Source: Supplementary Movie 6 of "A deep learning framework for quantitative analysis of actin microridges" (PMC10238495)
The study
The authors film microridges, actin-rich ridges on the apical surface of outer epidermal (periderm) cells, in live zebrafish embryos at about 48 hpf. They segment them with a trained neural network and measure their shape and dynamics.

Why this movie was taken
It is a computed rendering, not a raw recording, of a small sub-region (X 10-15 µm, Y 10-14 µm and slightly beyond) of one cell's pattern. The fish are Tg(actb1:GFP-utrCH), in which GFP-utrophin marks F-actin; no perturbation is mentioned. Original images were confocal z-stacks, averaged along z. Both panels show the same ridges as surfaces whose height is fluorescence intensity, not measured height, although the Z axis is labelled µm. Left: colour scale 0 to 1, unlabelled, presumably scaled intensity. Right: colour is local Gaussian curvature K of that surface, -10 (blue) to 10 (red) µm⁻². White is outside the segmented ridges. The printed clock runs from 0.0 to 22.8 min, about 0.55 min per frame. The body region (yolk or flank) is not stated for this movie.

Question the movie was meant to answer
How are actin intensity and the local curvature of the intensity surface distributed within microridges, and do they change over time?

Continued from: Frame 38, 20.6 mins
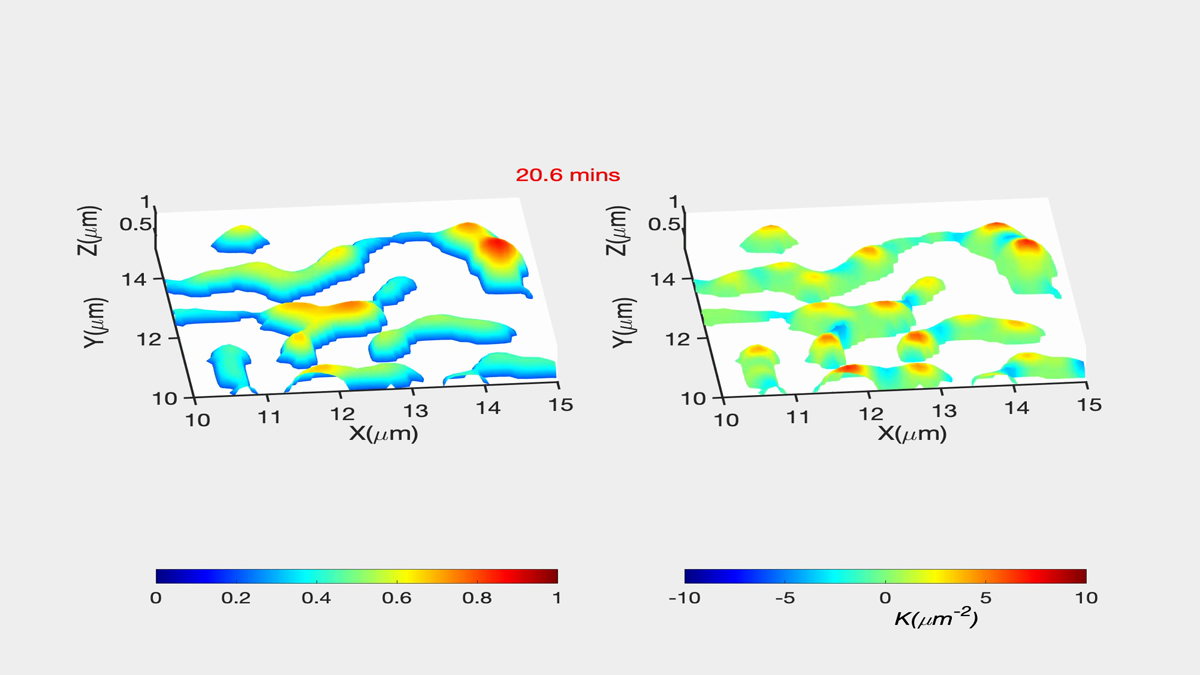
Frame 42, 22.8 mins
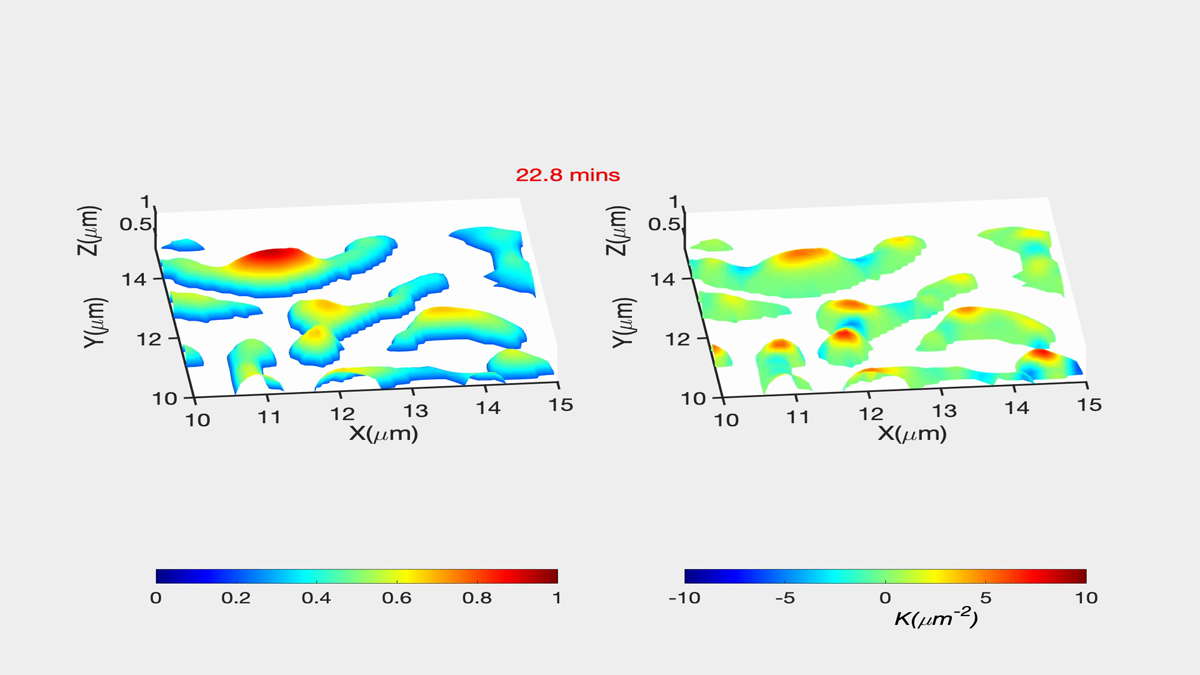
Following on from the 20.6-minute frame, the ridge pattern largely holds while the cell moves F-actin enrichment around it. The hotspot near 0.9 falls to about 0.4 by 21.1 minutes, yet its ridge remains; the whole cell dims by only about a tenth. Smaller peaks come and go elsewhere, then the long upper ridge, split at 22.2 minutes, rejoins and surges from about 0.6 to 0.95 by 22.8. Neighbours change far less or dim, so local assembly, perhaps with contraction, explains this better than focus.

Links stay changeable: the central ridge joins its dim neighbour at 22.2 minutes, then swaps it for the diagonal ridge, with a negative saddle before its actin-rich peg. The brightest crest is broad, with curvature only about 5-6, whereas a near-edge mound of about 0.6 reaches nearly 8-9; curvature again reports concentration rather than amount.

The frames at 5.6, 11.7, 17.8 and 20.6-22.8 minutes form one smooth run that leads into the frame printed 0.0. This last frame was therefore filmed roughly a minute before the first one shown, which is why they look alike. The upper-ridge surge here is the forerunner of the 0.0 to 0.6 peaks, so that ridge flares, dims and flares again within about two minutes, outlasting its pulses.

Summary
Periderm cells fold their apical membrane into F-actin-filled microridges. In other work, branched actin supports the ridges and cortical contraction helps pegs coalesce. Here GFP-utrophin-marked actin is repeatedly redistributed within ridges that mostly persist from one half-minute to the next.

The printed clock is not the filming order. The patch, and a wider view of the same cell, change smoothly only in the order 5.6, 11.7, 17.8, 20.6-22.8, then 0.0-5.0, 6.1-11.1, 12.2-17.2 and 18.3-20.0, as if numbered image files had been sorted as text. The abrupt "jumps" at 5.6, 11.7, 17.8 and 20.6 are therefore splices, not biology. Total duration and the half-minute step are unaffected, apart from one image missing between 22.8 and 0.0.

In filmed order (printed times), hotspots flare at 20.6 and on the upper ridge at 22.8, near 0.95. That ridge dims by 0.0 and flares again at 0.6. Links form and break at 2.2-3.9, and two hotspots near 0.8-0.9 at 5.0 subside by 6.1. The central ridge pulses to 0.95 at 7.2, evens out at 9.5, splits into mounds by 12.2 and rejoins at 12.8. Mounds brighten at 13.9-14.5, then crests dim to about 0.4 by 17.2 while a ridge chain stays linked to the end at 20.0 apart from a brief gap at 18.9. Local assembly and disassembly, perhaps with contraction, best explain opposite changes in neighbours.

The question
The movie answers this partly. F-actin is uneven along microridges: peaks of about 0.7-0.95 sit between stretches nearer 0.3-0.5. Most of the ridge surface is nearly flat in curvature (about three-quarters lies within ±2 µm⁻²); strong positive values sit on compact actin peaks and negative saddles on thin links. Curvature follows intensity only loosely (correlation about 0.5 within a frame): a peg of about 0.6-0.7 at 5.6 minutes has a stronger curvature peak than the broader 0.95 crest at 22.8. Both change within half a minute. In filmed order patch peaks are weakly lower later on, but one small patch cannot establish a trend. The movie cannot show membrane curvature, because height is intensity, and cell-wide signal changes, drift and thresholding limit comparisons across time.

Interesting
1. The ridge layout has a short memory. Between frames half a minute apart the drift-corrected pattern correlates at about 0.70, falling to about 0.49 after 4.4 minutes, close to the 0.45 of randomly paired frames. Ridges probably remodel gradually rather than in bursts. Confidence is high for the order and moderate for the timescale, since only sideways drift was corrected. Test by tracking ridges in whole cells in the restored order, with a membrane marker.

2. Actin-poor links empty and refill while adjoining ridges persist, so the membrane fold may stay continuous through actin gaps. Confidence is low because of thresholding, and because a far-edge ridge that seemed to vanish was only crossing the patch border. Test with simultaneous membrane and keratin imaging.

3. The whole cell's signal drops by about 10-20% in single frames (6.7, 15.6, 17.2, 20.0 minutes), beneath opposite local changes such as the upper mound and its partner at 14.5. The shared part could be focus or a cell-wide actin or tension change; the local part could be exchange of filaments or independent turnover. In other work, photoconverted actin in ridges is lost within minutes (PMC4309568). Confidence is moderate that both components exist, low on cause. Test with a reference membrane signal, photoactivated actin, and acute Arp2/3 or myosin II inhibition.

